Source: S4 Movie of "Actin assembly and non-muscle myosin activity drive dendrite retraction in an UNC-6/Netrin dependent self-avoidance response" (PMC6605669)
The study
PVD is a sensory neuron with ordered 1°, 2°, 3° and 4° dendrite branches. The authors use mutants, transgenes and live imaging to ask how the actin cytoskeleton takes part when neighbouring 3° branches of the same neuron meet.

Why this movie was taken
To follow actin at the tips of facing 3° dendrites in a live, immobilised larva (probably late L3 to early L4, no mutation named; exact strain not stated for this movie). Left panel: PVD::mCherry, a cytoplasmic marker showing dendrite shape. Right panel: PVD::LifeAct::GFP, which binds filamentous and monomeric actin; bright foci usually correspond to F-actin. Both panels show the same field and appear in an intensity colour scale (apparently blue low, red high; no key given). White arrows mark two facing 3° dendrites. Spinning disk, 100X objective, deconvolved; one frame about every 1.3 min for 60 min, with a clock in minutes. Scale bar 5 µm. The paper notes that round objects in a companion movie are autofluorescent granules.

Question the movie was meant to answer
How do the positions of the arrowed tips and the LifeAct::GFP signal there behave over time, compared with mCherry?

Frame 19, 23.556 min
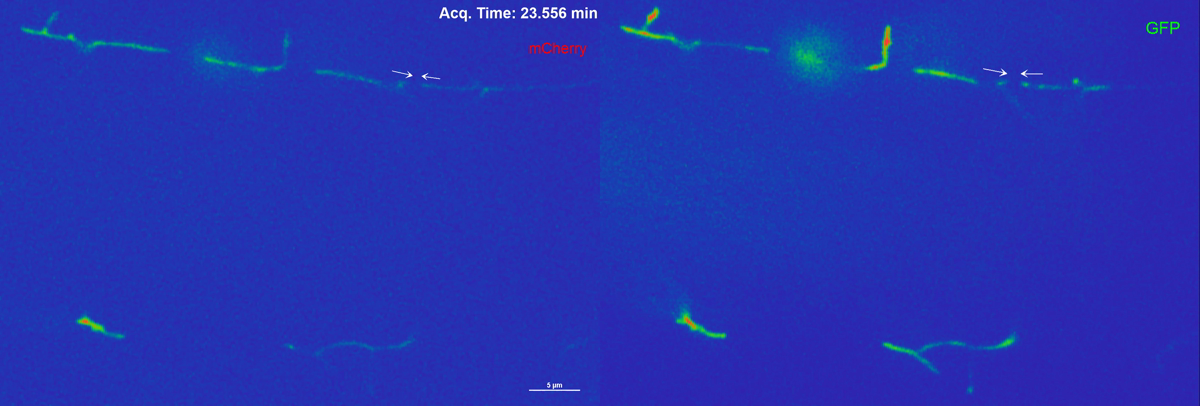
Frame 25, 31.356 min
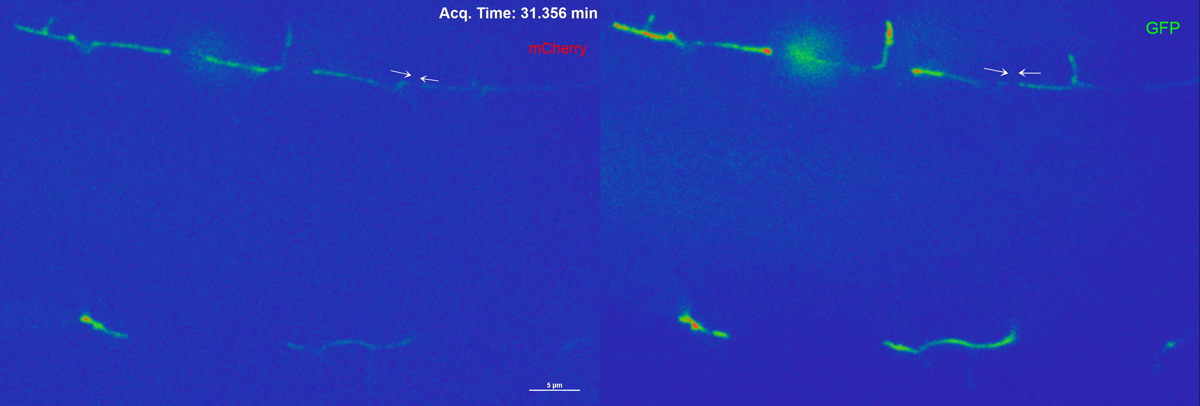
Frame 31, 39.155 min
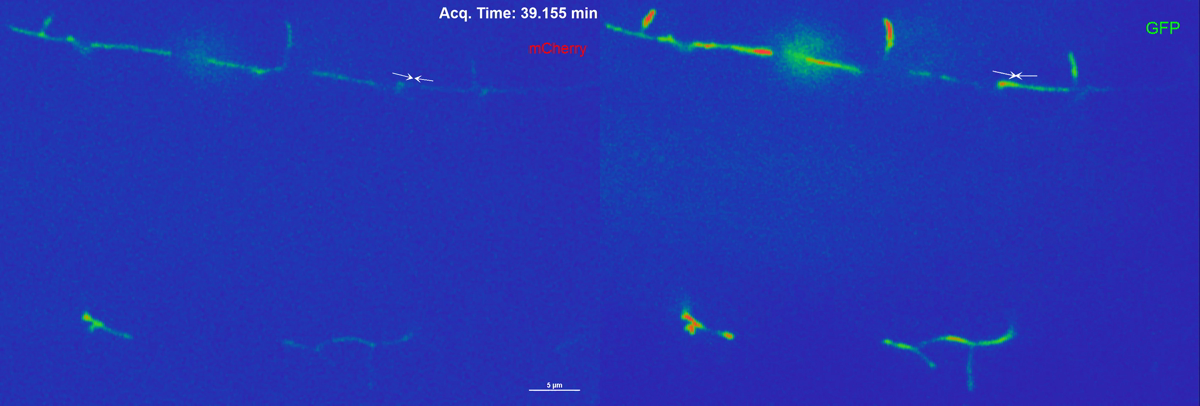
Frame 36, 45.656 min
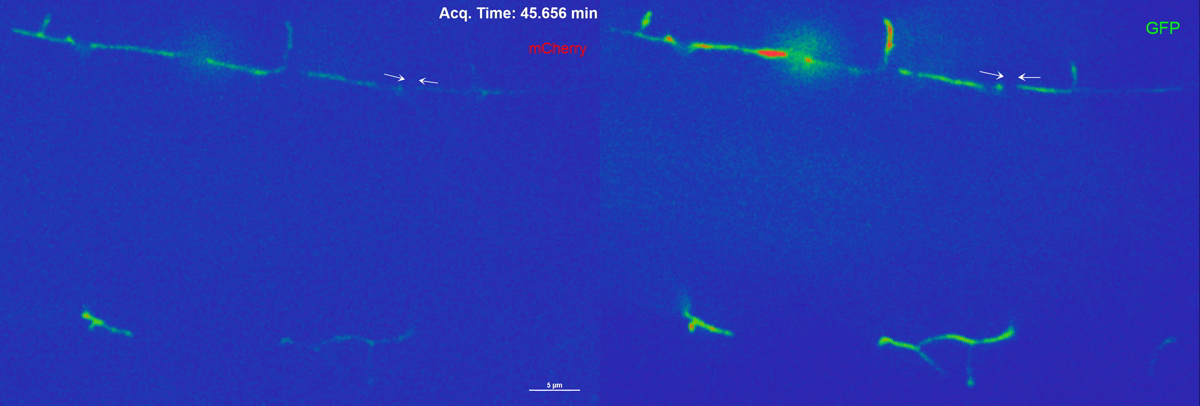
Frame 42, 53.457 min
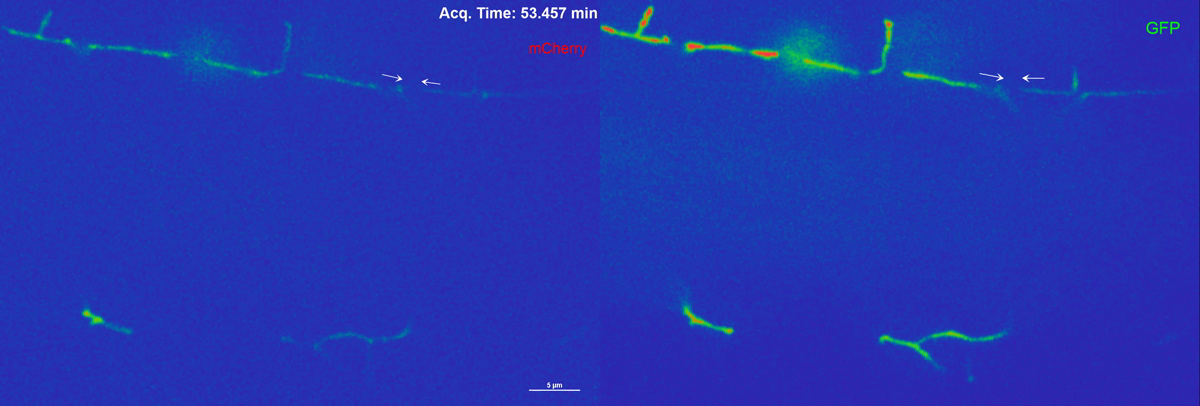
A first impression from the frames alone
After probable contact, the partner's F-actin peak moves from tip to shaft as the tip withdraws. Seen: at 39.2 min the partner's LifeAct ends in a strong focus at the near tip's position. By 41.8 min the focus is gone and the brightest LifeAct lies several µm back in the shaft. By 43-45 min the LifeAct end has drawn back about 2 µm. Shaft mCherry stays flat, so cytoplasmic volume does not explain the shaft rise. Inference: this could be myosin-driven rearward flow, or tip disassembly with new assembly behind. Earlier losses of tip actin in this movie happened without an obvious rearward peak, which makes this one different.

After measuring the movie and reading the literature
Actin peak slides back as touching dendrites part
In the single contact seen between two branches of one worm neuron, the brightest actin signal shifted from the contact point back along one branch at about 0.9 µm per minute, but similar shifts in that branch at two other times, without contact, mean that contact need not be the cause.

The tests that would settle cause cannot be run here: fast sampling, photoconversion, myosin loss and many contacts. There is one contact in one animal. The nearest thing to a contact control, other times in the same branch, came out against a contact-specific effect.

Neighbouring 3° branches of PVD grow toward each other, touch and separate. The first reader saw, around 39-45 min, the partner's actin peak move from tip to shaft as the tip withdrew.

The rearward shift is there. After registration on mCherry, the LifeAct peak on the partner alone runs 418, 424, 441, 448, 459 in frames 31-35, about 0.87 µm/min. Shaft mCherry stays flat. The lowest mCherry value in the gap rises clearly above its usual range in frames 30-32, which supports contact.

Three parts of the account weaken. The bright focus lies on the near branch's own node, which flashes at several other times, and the mCherry minimum in frame 31 is beside the partner's usual tip. S5C Fig, read by eye, fits this event with each tip as its own trace if left and right are swapped. The partner's mCherry edge is about the same before and after, so what disappears is the bridge. Shaft actin was already rising in frames 28-29.

Is it specific to contact? An automatic run finder gives three rearward and no forward runs in this partner (shuffle p=0.010), and only one of the three is at the contact; the other two are dimmer. Across eight segments in two movies there were six rearward and three forward runs, and only this partner clearly exceeded its null, so I make no claim about PVD dendrites in general. A slow rearward shift in S3 with an open gap failed its shuffle test (p=0.11). In the main movie other statistics are mixed: velocity score p=0.004 with the node but tied by frame 21, p=0.04 without it, and centroid rank 26 of 44.

The best reading is a mobile actin patch, or rearward-shifting actin activity, in one branch, about 55% likely; separate flashes are the main rival. In fly dendrites actin blobs move both ways at about 1.4 µm/min and direction does not predict retraction. The source paper likens its LifeAct fluctuations to blobs and proposes NMY-1-driven flow without showing it; it plots tips and reports no significant change at contact. What remains new is one PVD example coinciding with a sister contact.

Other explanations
1. Two or more independent flashes: the near node's recurrent flash (frames 30-31), then local assembly in the partner (32-34). For: node flashes recur; the mCherry minimum lies by the partner tip; S5C matches if each tip is its own trace; 1.3 min sampling cannot tell flow from turnover. Against: ordered partner peaks over five frames. About 27%.

2. Contact-triggered, myosin-driven retrograde flow. For: timing; near-constant total in frames 30-33; the paper proposes NMY-1 retrograde flow. Against: 2 of 3 rearward runs in this branch are outside contact; shaft rise beforehand; no net partner shortening. About 12%.

3. Focus, drift or display artefact. Against: mCherry node and shaft remain visible and drift between frames 29 and 33 is under 1 px; no duplicated frames. About 6%.

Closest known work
Nearest: PMC6168249 (opened, passages read). Drosophila class IV da dendrites: actin blobs 1-6 µm long, 1.4±0.6 µm/min, 47% retrograde; retrograde blobs in 33.3% of retracting and 57.1% of extending dendrites; direction judged not to dictate tip dynamics. Same: rearward moving LifeAct signal in a similar speed range. Left as new: one example in PVD, coinciding with a sister-branch contact.

PMC6605669 (source, opened): tip LifeAct at contact, mentions blobs and possible NMY-1 flow; no track shown.
PMC8290545 (opened, passages): LifeAct swellings before PVD branching; no rearward pulse in those passages.
PMC11613958 (opened, passages): PVD contact-dependent retraction and Lifeact levels; no travelling patch at contact in those passages.
Liao 2018 (MIG-14, cited) did not come up in the search and was not read.

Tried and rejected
Drift, duplicated frames and focus loss. Centroid-shift test: did not single out the event. Fast velocity score on S3: small on all paths; slow score on the S3 branch: p=0.11, so my earlier use of S3 as a firm contact-free control is withdrawn. Mean gap mCherry as a contact test: not specific, replaced by the gap minimum. Net partner shortening: not found. Not possible with these files: sampling at 5 s or less, photoconversion, myosin or UNC-34 loss, many contacts.

